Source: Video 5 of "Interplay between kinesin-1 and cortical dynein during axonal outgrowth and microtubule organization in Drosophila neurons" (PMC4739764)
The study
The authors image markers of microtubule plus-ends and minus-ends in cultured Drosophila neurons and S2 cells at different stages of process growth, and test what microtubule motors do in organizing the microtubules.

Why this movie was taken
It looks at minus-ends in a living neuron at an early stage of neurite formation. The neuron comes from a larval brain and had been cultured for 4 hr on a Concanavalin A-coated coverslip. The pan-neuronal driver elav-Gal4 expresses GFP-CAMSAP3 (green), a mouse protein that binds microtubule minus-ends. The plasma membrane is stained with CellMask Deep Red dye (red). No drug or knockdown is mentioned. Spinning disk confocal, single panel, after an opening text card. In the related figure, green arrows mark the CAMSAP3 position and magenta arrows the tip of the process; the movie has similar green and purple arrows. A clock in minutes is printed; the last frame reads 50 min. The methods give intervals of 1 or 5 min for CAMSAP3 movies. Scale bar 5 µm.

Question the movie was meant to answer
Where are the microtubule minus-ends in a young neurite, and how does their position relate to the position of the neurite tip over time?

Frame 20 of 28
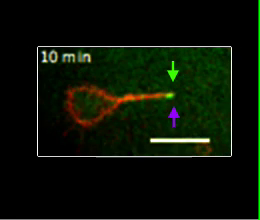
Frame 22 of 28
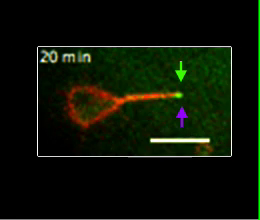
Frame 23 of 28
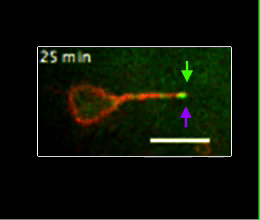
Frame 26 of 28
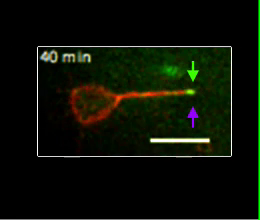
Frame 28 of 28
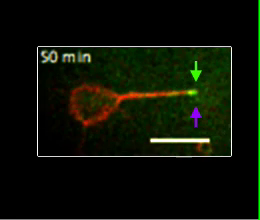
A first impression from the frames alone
Membrane leads and minus-ends catch up, the reverse of simple pushing. A faint membrane fringe lies ahead of the CAMSAP3 cluster at 25 min and a clearer sliver at 30 min. By 35 min the cluster reaches the edge. In the one growth episode where the two can be told apart, the membrane is ahead first. If minus-ends push the membrane, they should be in contact with it while it advances. An actin-based protrusion followed by microtubule filling would give the seen order and would complicate the conclusion on the title card. The order is seen in the frames. The actin role is inference. The gap is only slightly above the resolution limit, and steps of 5 min could hide contact in between.

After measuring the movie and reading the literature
Brief membrane spikes at a growing neurite tip
In one young fly neuron, a thin strip of membrane sticks out beyond the microtubule-end marker in 3 of 11 frames, but the marker does not advance faster afterwards, so the strip is probably a passing filopodium and does not show that membrane leads growth.

The movie asks where minus-ends lie relative to a growing neurite tip. The first reader saw membrane ahead of CAMSAP3 at 25 and 30 min, then catching up, and proposed the reverse of pushing.

The tests that would decide cause were not possible: there is no actin or tubulin marker, no actin drug and nothing faster than 5 min. The order test could be run, and it came out against the reversal, with little power.

What is seen: a red-only strip ahead of the cluster in 3 of 11 frames of one neuron. It is strong at 30 min (5.9 sd) and 0 min (5.5 sd) and borderline at 25 min (3.4 sd) after allowing for 11 frames. The other 8 frames would have shown a 30-count strip. The lead at 30 min is 5-6 px at all thresholds; at 0 and 25 min it depends on threshold. Fig. 1I shows the fringe at 0 and 30 min. The reader missed the 0-min case.

If membrane leads, slivers should come before larger advances. The cluster moved on average 0.19 um after slivers and 0.27 um otherwise (P as large 0.80), and the fastest step had no sliver in either frame. In 2 of 3 cases the red end then went back. Between 30 and 35 min, after drift correction, the red end retreated about 2 px while the cluster advanced about 1 px, so the edge met the cluster partly by withdrawing. Against my reading, between 25 and 30 min the red end did extend first, and red-end steps into these two sliver frames were large (P 0.067, partly circular). One episode led by the membrane is not excluded.

The simplest explanation is a transient filopodium-like spike. Fig. 1G shows a thin red process beyond CAMSAP3 on another 4-hr neurite. Fly neurons make filopodia that aid initiation, and reviews already pair actin protrusion with microtubule sliding. Actin in this sliver is inference. In Video 4 the S2 red-only tip arises differently, by CAMSAP3 retracting during a pause; slippage too brief to see could act here.

About the source: Fig. 1H plots one overlapping line although Fig. 1I shows small gaps, and the 5-um bars of Fig. 1I and Video 5 differ about two-fold for the same neuron.

Verdict: a real, small detail with an ordinary explanation. In this neuron membrane extends past detectable minus-ends in 3 of 11 frames; which side drives growth is not shown.

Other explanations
(a) Membrane leads, minus-ends fill in behind (first reader): about 15%. For: 25-30-35 min, 1 episode, cluster moves forward after the sliver. Against: no larger advance after slivers (P 0.80), red end retreats in 2 of 3 cases, 35-min contact came partly by retreat. Untested: actin dependence, fast timing.
(b) Minus-ends slip back while membrane stays, as in Video 4: about 15%. For: 1 S2 process and text. Against: uncorrected cluster front moved forward in 10 of 10 intervals (+0.04 to +0.47 um), though 5-min steps can hide excursions.
(c) Microtubules with little or no CAMSAP3, such as plus-ends, fill the sliver: about 5%. No tubulin or EB1 in this cell. The sliver is dimmer than the shaft (about 30-40 vs 133-148 counts), which suits a thinner process but does not exclude a microtubule.
(d) Artefact: about 5%. Against: fixed channel offset or bleed-through should act in all frames, but 8 of 11 lack it; Fig. 1I, another rendering of the same raw data, shows the fringe at 0 and 30 min and not at 15 or 45 min. For: 25 min alone is borderline.

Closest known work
Nearest: PMC4739764 (source, opened). S2 tip without CAMSAP3 is plotted and described as a pause; Fig. 1G and 1I show red beyond CAMSAP3 in young neurons without comment. What is left as new: timing of the red-only strip in the one neuron, 3 of 11 frames, with no following speed-up.
PMC10913830 (review, passages opened): actin-driven protrusion, then microtubule engorgement; also says fly neurite initiation can proceed by microtubule pushing despite actin depolymerization (citing Lu et al. 2013). Same: both models already set side by side. Differs: no minus-end versus tip timing in the passages read.
PMC3065487 (passages opened): fly primary neurons nearly without filopodia (DAAM Sop2 mutants) make neurites in only 20% of cells. Same: filopodia aid initiation. Differs: no CAMSAP in the passages read.
PMC3846809 (passages opened): protrusion-engorgement and kinesin sliding, review.
PMC7021487 (passages opened): sliding control; leaves a concurrent actin role open.
Lu et al. 2013, PMC3676710: not in the collection, not read.

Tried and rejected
Half-maximum edges hide the dim sliver (gap 0.01 px at 25 min, 1.17 px at 30 min). Sliver length vs next advance: rho -0.37, p 0.29; vs preceding advance: rho -0.76, p 0.011, not relied on because length contains the same front position and several tests were made. Red-end next step after slivers 0.029 vs 0.248 um, P(as small) 0.19, and partly circular, so no slowdown is claimed. My first report called the 30-35 min red retreat unreliable because of drift; correcting for the ring makes it larger (2.1 px), though one ring at the field edge is a weak reference. Soma drift was not used because the soma changes shape.

